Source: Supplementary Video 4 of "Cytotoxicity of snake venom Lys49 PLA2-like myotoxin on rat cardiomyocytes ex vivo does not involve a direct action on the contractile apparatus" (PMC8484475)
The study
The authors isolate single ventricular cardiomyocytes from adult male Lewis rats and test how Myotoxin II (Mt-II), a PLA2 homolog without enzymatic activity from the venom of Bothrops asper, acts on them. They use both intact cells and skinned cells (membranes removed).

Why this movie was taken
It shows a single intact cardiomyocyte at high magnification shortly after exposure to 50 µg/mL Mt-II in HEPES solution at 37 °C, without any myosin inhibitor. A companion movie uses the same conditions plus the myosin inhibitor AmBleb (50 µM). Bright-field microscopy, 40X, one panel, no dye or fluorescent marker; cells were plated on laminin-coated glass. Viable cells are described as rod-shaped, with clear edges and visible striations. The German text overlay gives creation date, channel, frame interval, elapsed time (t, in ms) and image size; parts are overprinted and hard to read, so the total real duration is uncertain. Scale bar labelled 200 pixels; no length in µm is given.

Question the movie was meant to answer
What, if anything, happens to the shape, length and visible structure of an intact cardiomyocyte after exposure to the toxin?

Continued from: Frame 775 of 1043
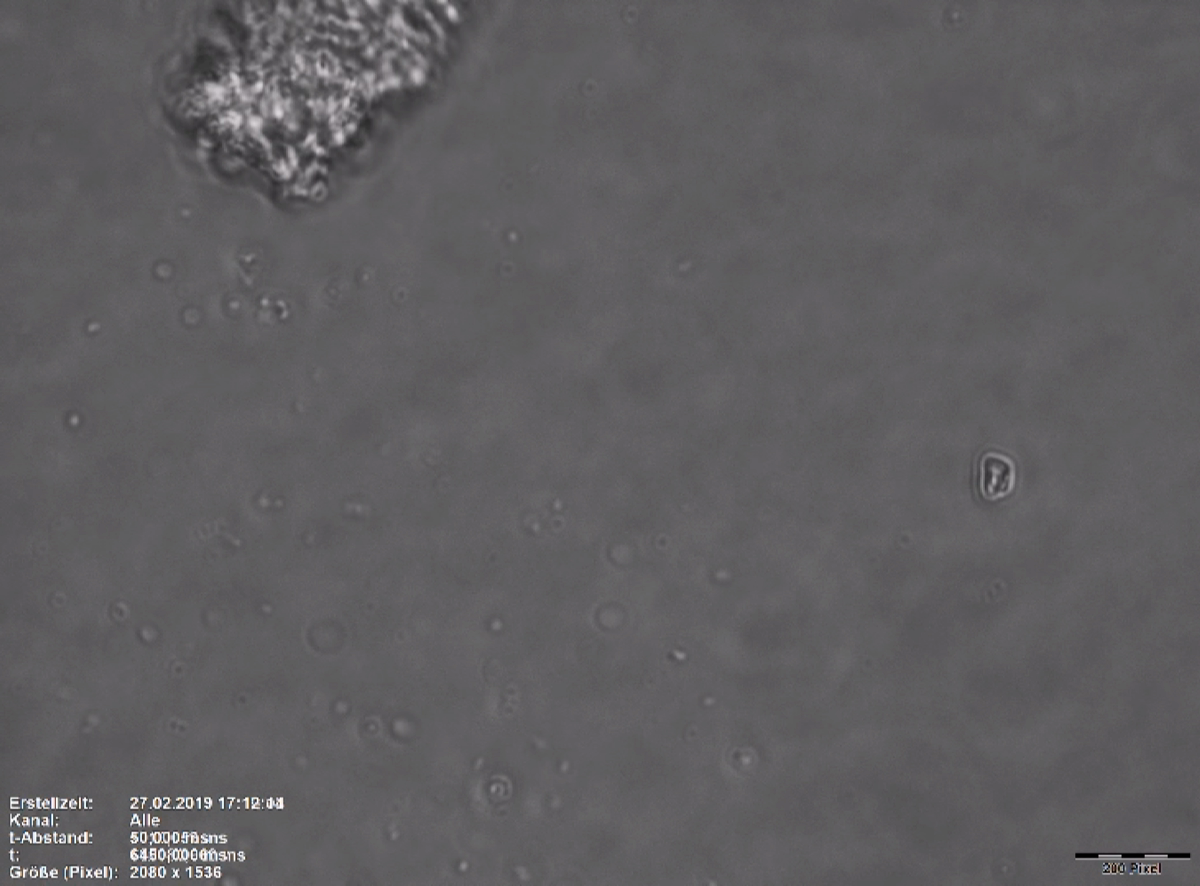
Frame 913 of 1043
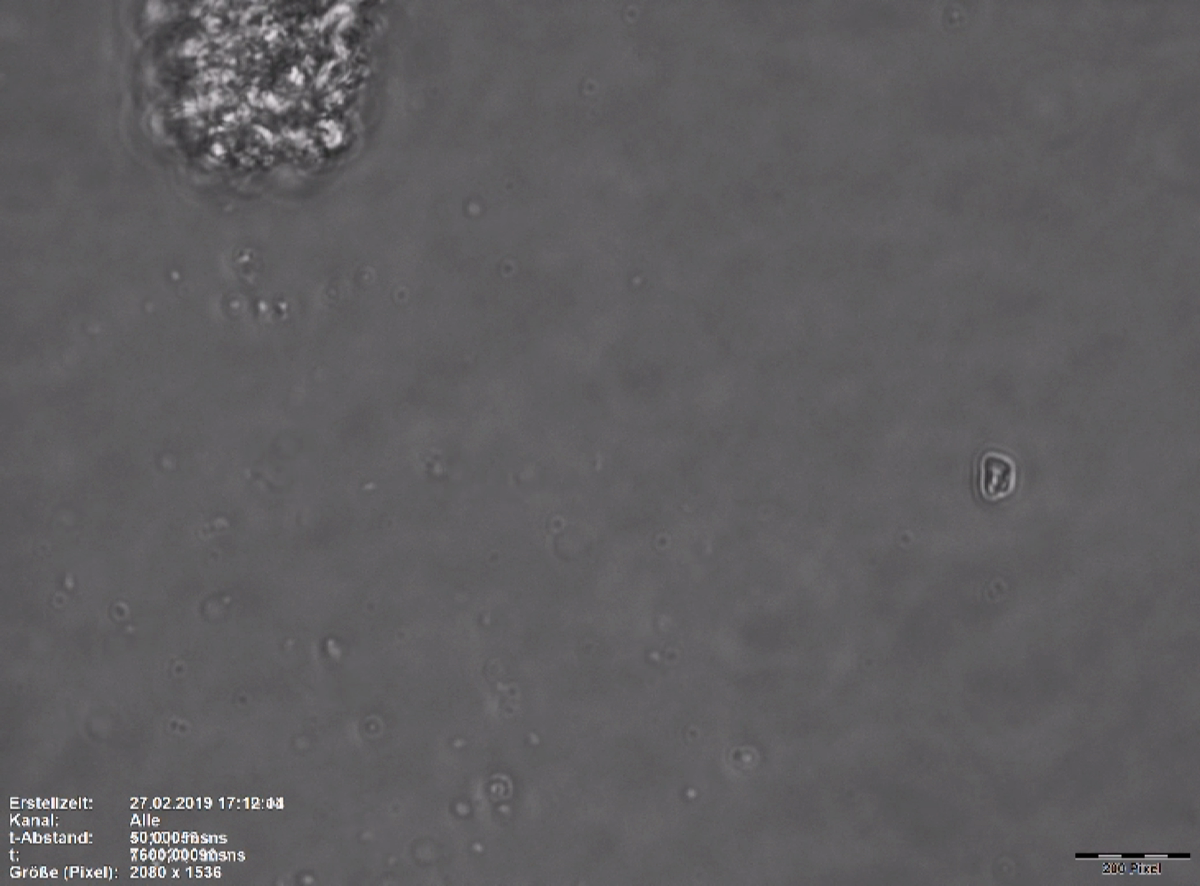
The cardiomyocyte stays in hypercontracture and shows no relengthening, which settles the question I left open: this is a contracture, not a twitch. The slower clock suggests about 23 s (roughly 129 to 152 s), far longer than a rat ventricular twitch needs to relax at 37 °C. Calcium removal has therefore probably failed, and falling ATP may now be adding rigor crossbridges that cannot detach.

After the fast collapse comes a slower rounding. The pointed end is drawn into a blunt dome, the mass swings sideways, and the remaining crowded bands give way to coarse granules. Myofibrils are probably buckling and losing register as thick filaments are driven against Z-discs, although rotation out of focus could hide some order. Faint rounded bulges along the margin may be sarcolemma lifting off the shrunken myofibrils, but optical halos make this uncertain. Loss of barrier function is plausible, yet bright-field cannot show whether it preceded the contracture or followed from it.

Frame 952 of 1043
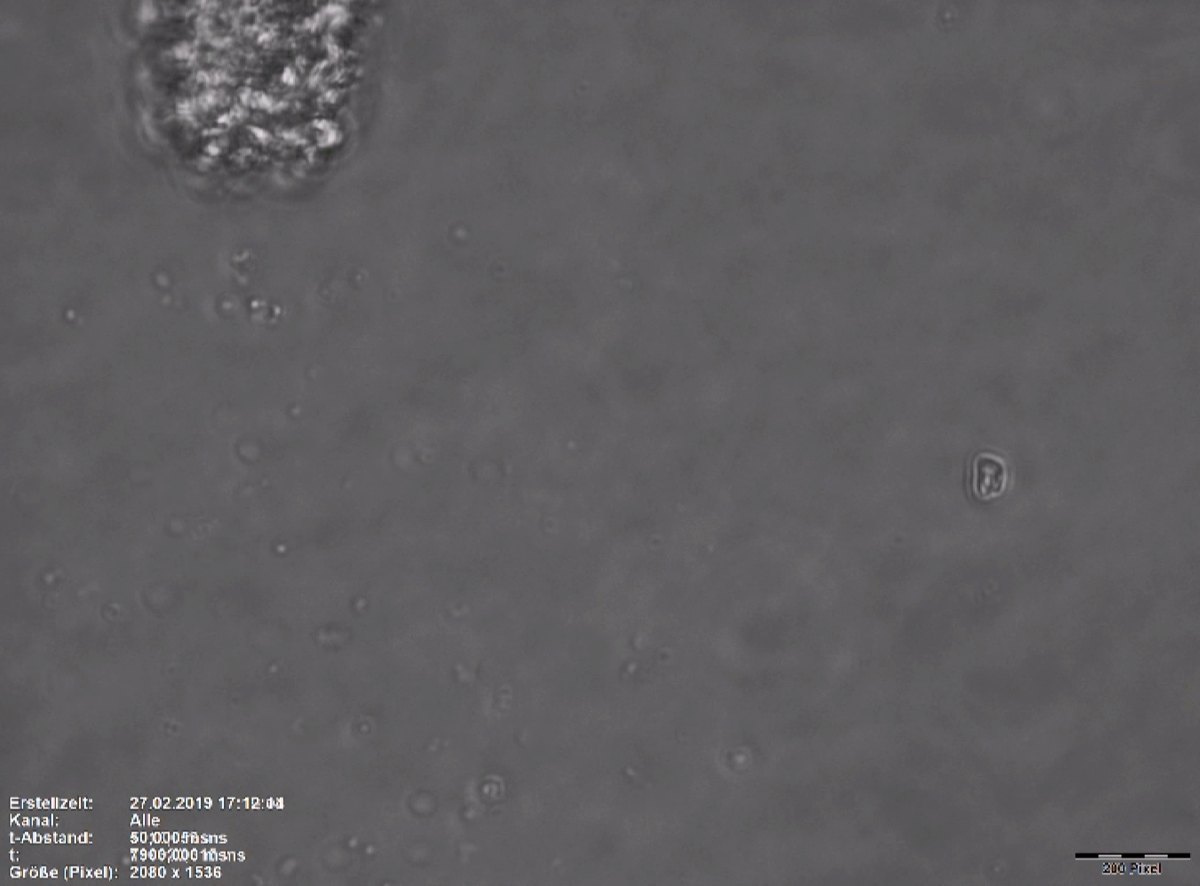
The cardiomyocyte stays locked in hypercontracture, and its slow rounding has now nearly stopped. The blunt dome keeps its outline, and the coarse granules keep their arrangement, for what the slower clock suggests is about 6 s (roughly 152 to 158 s). The small sideways step at the end is shared by the bath particle, so it is not cell movement.

A wave-driven mass would be expected to pulse as calcium was released and taken back up, and this one does not in the images caught about once a second. Crossbridge force has therefore probably reached its limit against compressed filaments and buckled myofibrils. Sustained calcium activation, rigor from ATP loss, or both could hold it there; shape cannot tell them apart.

The pale bulges along the margin do not clearly enlarge, so there is no sign yet of rapid swelling or of a sarcolemmal bleb bursting. That leaves slower membrane failure possible, and still does not show when Mt-II first breached the sarcolemma, if it did.

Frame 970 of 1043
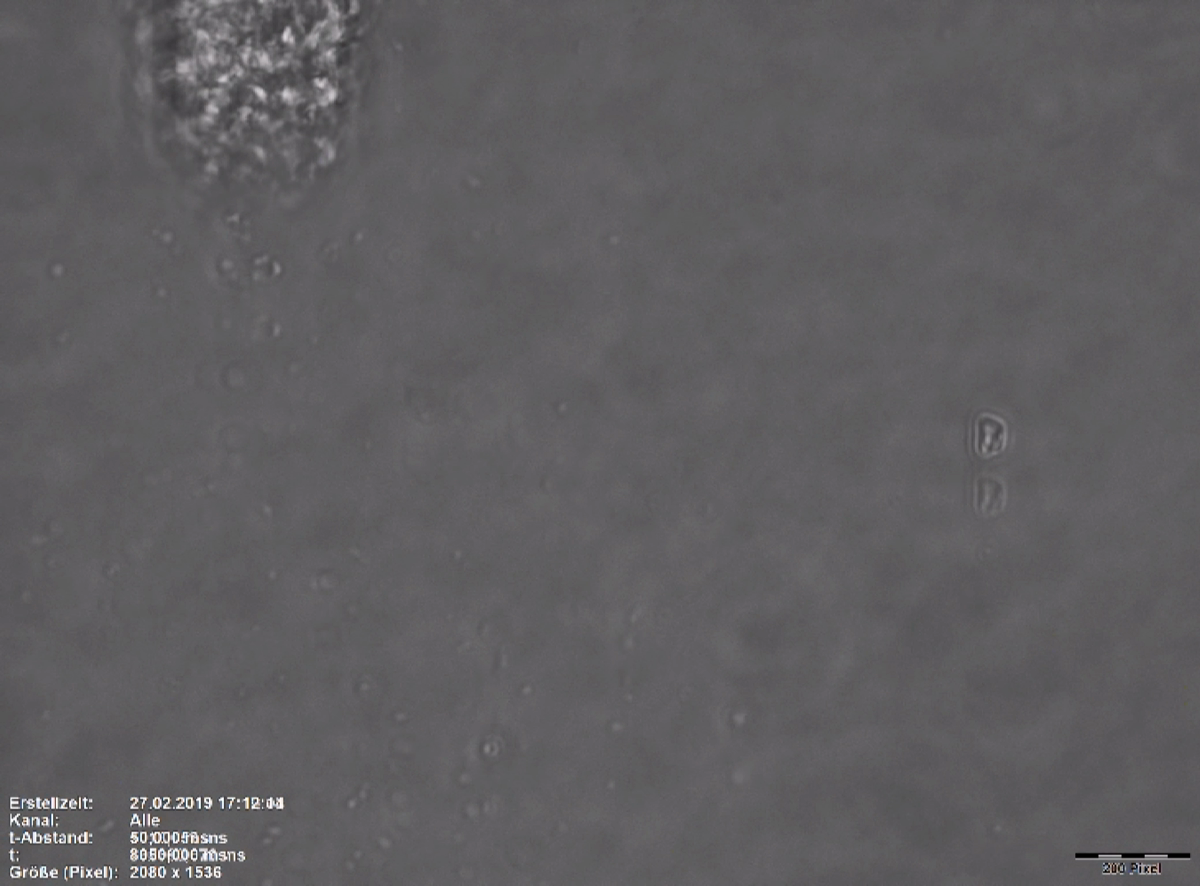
The cardiomyocyte is still in hypercontracture, with no contraction, relengthening or swelling evident over what the slower clock suggests is about 3 s. Its end seems to fray and its granules to fade, but the bath particle doubles at the same moment. Two field positions are therefore blended after a stage shift, and the ragged margin is not evidence that the sarcolemma is dissolving.

This blended view is repeated unchanged to the end of the interval, so it cannot test whether the collapsed myofibrils pulse. Crossbridges are probably still held by sustained calcium, by rigor as ATP falls, or both. The small bodies near the blunt end move with the field and were already there, so they are not newly shed blebs. Whether Mt-II lesions are now letting cytosolic contents escape cannot be seen without a dye.

The blending also shows that one image can record movement as blur. In the earlier softenings only the cell blurred while the particle stayed sharp, so there it was the cell that moved.

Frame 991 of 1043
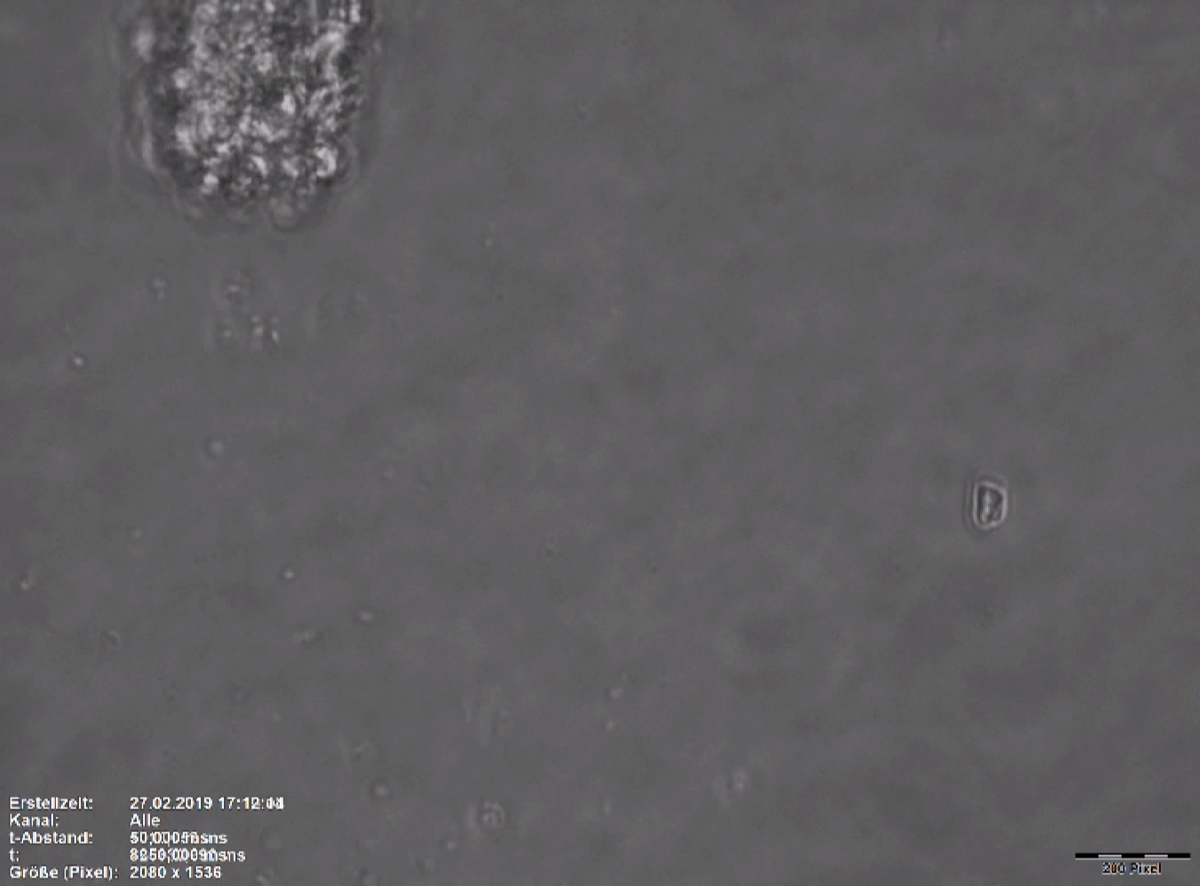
The cardiomyocyte remains in hypercontracture, with no pulsing or relengthening for what the slower clock suggests is about 4 s. Its blunt end looks sharp again immediately, confirming that the fraying and fading in my last note were blending, not loss of cell contents. The dense granules then hold their arrangement, so the collapsed myofibrils probably remain locked by calcium-activated crossbridges, rigor, or both.

The margin of the blunt end now resolves into pale, rounded lobes with a notch between them. They are probably blebs, where sarcolemma has come away from the shrunken cytoskeleton and cytosol has pushed beneath it, which strengthens my earlier tentative reading. They become more distinct but scarcely extend once the late field shift, shared by the bath particle, is allowed for, so focus may contribute. Intact outlines do not prove an intact barrier: Mt-II lesions would be invisible here, and hypercontracture alone can cause blebbing.

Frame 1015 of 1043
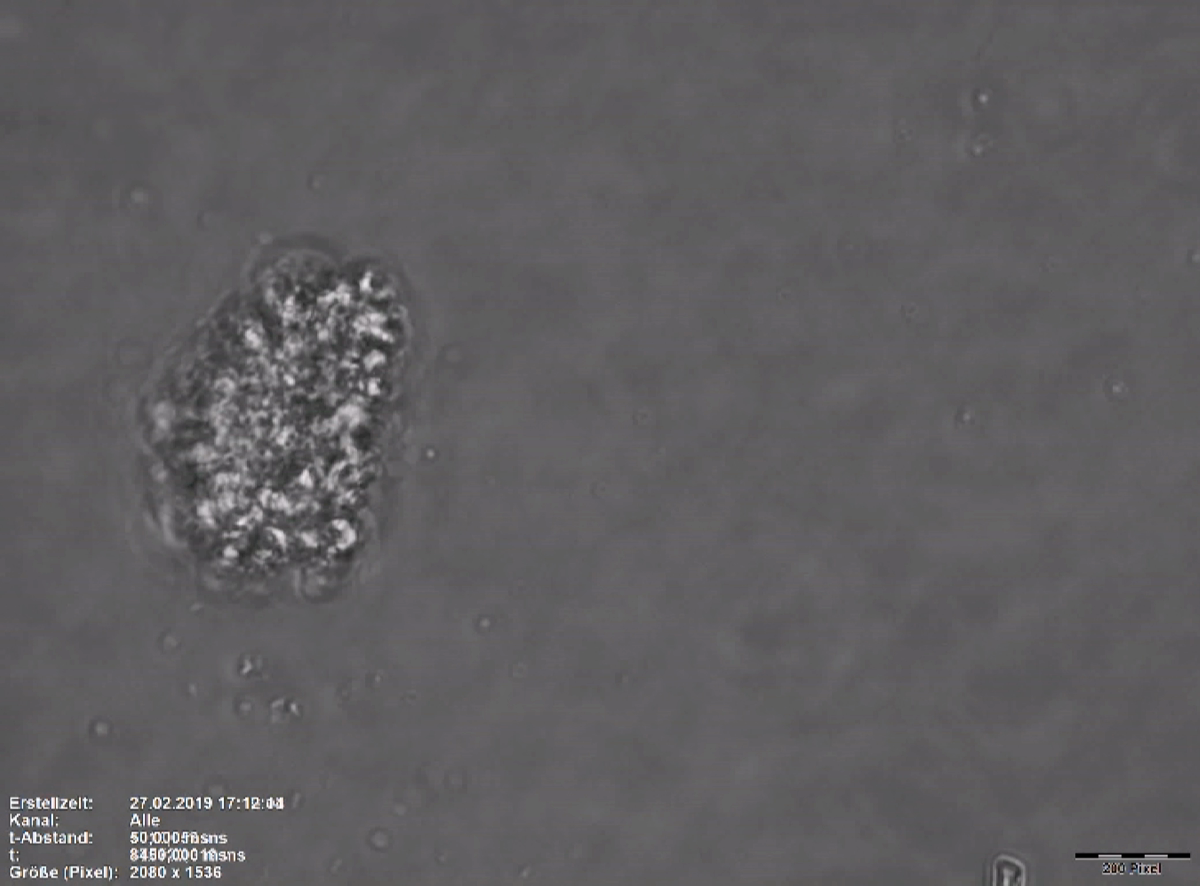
The cardiomyocyte has collapsed along its whole length. An abrupt field shift, shared by the bath particle, brings the formerly hidden end into view and shows that no relaxed, striated segment survives there. The entire cell is now a granular mass only about 1.4 times as long as it is wide, so calcium activation, rigor or both probably engaged myofibrils throughout, not just near one end.

This fits my earlier idea of a contracture advancing from near or beyond the original field edge, but cannot locate its source, because the far end was not watched as it collapsed. Pale rounded lobes at both ends are probably sarcolemmal blebs, extending the membrane-cytoskeleton separation beyond the previously visible end. They identify no single Mt-II lesion, and hypercontracture alone could cause them.

The granules keep their arrangement over the roughly 4 s suggested by the slower clock, with no pulsing or relengthening.

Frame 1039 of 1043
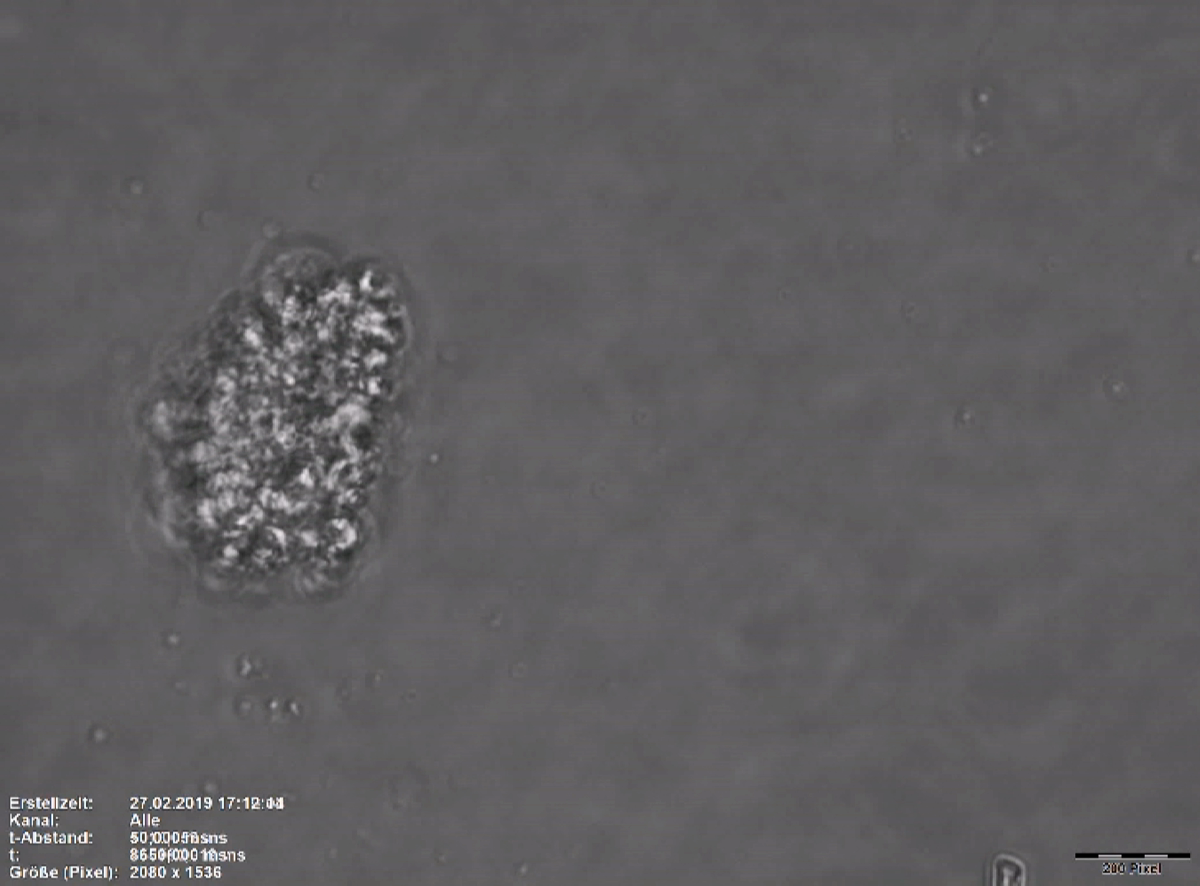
The cardiomyocyte stays locked in hypercontracture to nearly the end of the movie. Its granules and outline hold for what the slower clock suggests is another 4 s, to roughly 173 s, and the small bodies beside it drift slightly, so the stillness belongs to the cell and not to a frozen image. The probable sarcolemmal blebs at both ends neither clearly grow nor burst; small changes in their sharpness are no larger than the flicker.

Some 45 s without relengthening means calcium removal, ATP supply or both have probably failed, leaving myosin with no route back to rest. About two minutes of rest, broken by small reversible contractions and followed by collapse within about 6 s, fits a leak that was compensated until it crossed a threshold, with Mt-II lesions the likely source. This single cell has no untreated control and no calcium or membrane dye, so that cause remains an inference. The AmBleb companion should show how much of the shape change needs myosin force, though not by itself whether the membrane was breached first.

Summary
A resting cardiomyocyte keeps cytosolic calcium low and ATP high, so few crossbridges pull and its sarcomeres stay in register. This cell returned to that state repeatedly for about two minutes (frames 1 to about 730), with no lasting shortening or swelling, but it was not silent. In about a dozen brief episodes its striations and free end blurred and recovered while the bath particle stayed sharp, probably small spontaneous contractions. Times are provisional: one overprinted clock reaches only about 8.7 s, but the slower one advances about 1 s per new image and stops when an image repeats, so the movie probably lasts nearly three minutes. At about 123 s (frame 742) the free end drew in by about 3%. By about 129 s (frame 775) the cell was in hypercontracture, with collapse spreading from near the field edge toward the free end. It rounded more slowly to about 152 s (frame 913), its bands giving way to coarse granules, and never relengthened before the end, near 173 s. A field shift showed that the whole cell had collapsed. Unblocked myosin probably supplied the force, driven by calcium overload and perhaps later held by rigor. In other intact rat cardiomyocytes Mt-II disrupted the plasma membrane, raised calcium and increased shortening, then caused hypercontraction within minutes (PMC11096208); a leak here is likely but not seen.

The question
After a period of rest and small reversible contractions in Mt-II, the cardiomyocyte shortened irreversibly, lost its rod shape and cross-striations, and became a granular mass about 1.4 times as long as wide, with probable marginal blebs. The movie answers clearly what happened to shape and structure: frames 1, 313 and 514 show the intact state, 742 the onset, 775 the collapse, and 913 and 1039 its persistence. It answers only partly for length, because one end lay at or outside the field edge until about frame 1015. In the AmBleb companion one cell shortened by roughly a fifth and its neighbour hardly changed; both stayed elongated, so myosin force is probably needed for the full collapse. This movie does not show that Mt-II was the cause or breached the membrane: it is one cell, without an untreated control or calcium or membrane dye.

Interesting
1. The cell made small, reversible contractions before it collapsed. They may be spontaneous calcium releases as a leak loads the sarcoplasmic reticulum; muscle fibres exposed in vivo to Bothrops asper venom or a myotoxin also contract early, before losing striations (PMC11096208). Confidence is good that the cell moved and moderate that it contracted, because a passive lift of the free end could blur it too. Fast calcium imaging in treated and untreated cells would test it.

2. Resting length held until the final seconds, then collapse crossed the visible cell in about 6 s. That is slower than calcium waves in permeabilised rat hearts (about 118 µm/s, PMC9842683), so overload may have spread segment by segment from a local lesion. Confidence is moderate for direction and speed, low for mechanism. Confocal calcium imaging of whole cells, with ryanodine and thapsigargin to disable the sarcoplasmic reticulum and with or without external calcium, would test it.

3. Pale lobes formed along the margin after collapse and barely grew. Sarcolemma may be separating from the cytoskeleton, through contraction or toxin damage. Confidence is moderate that they are blebs, given optical halos. A membrane dye plus propidium iodide, with and without AmBleb, would show whether permeability precedes force.

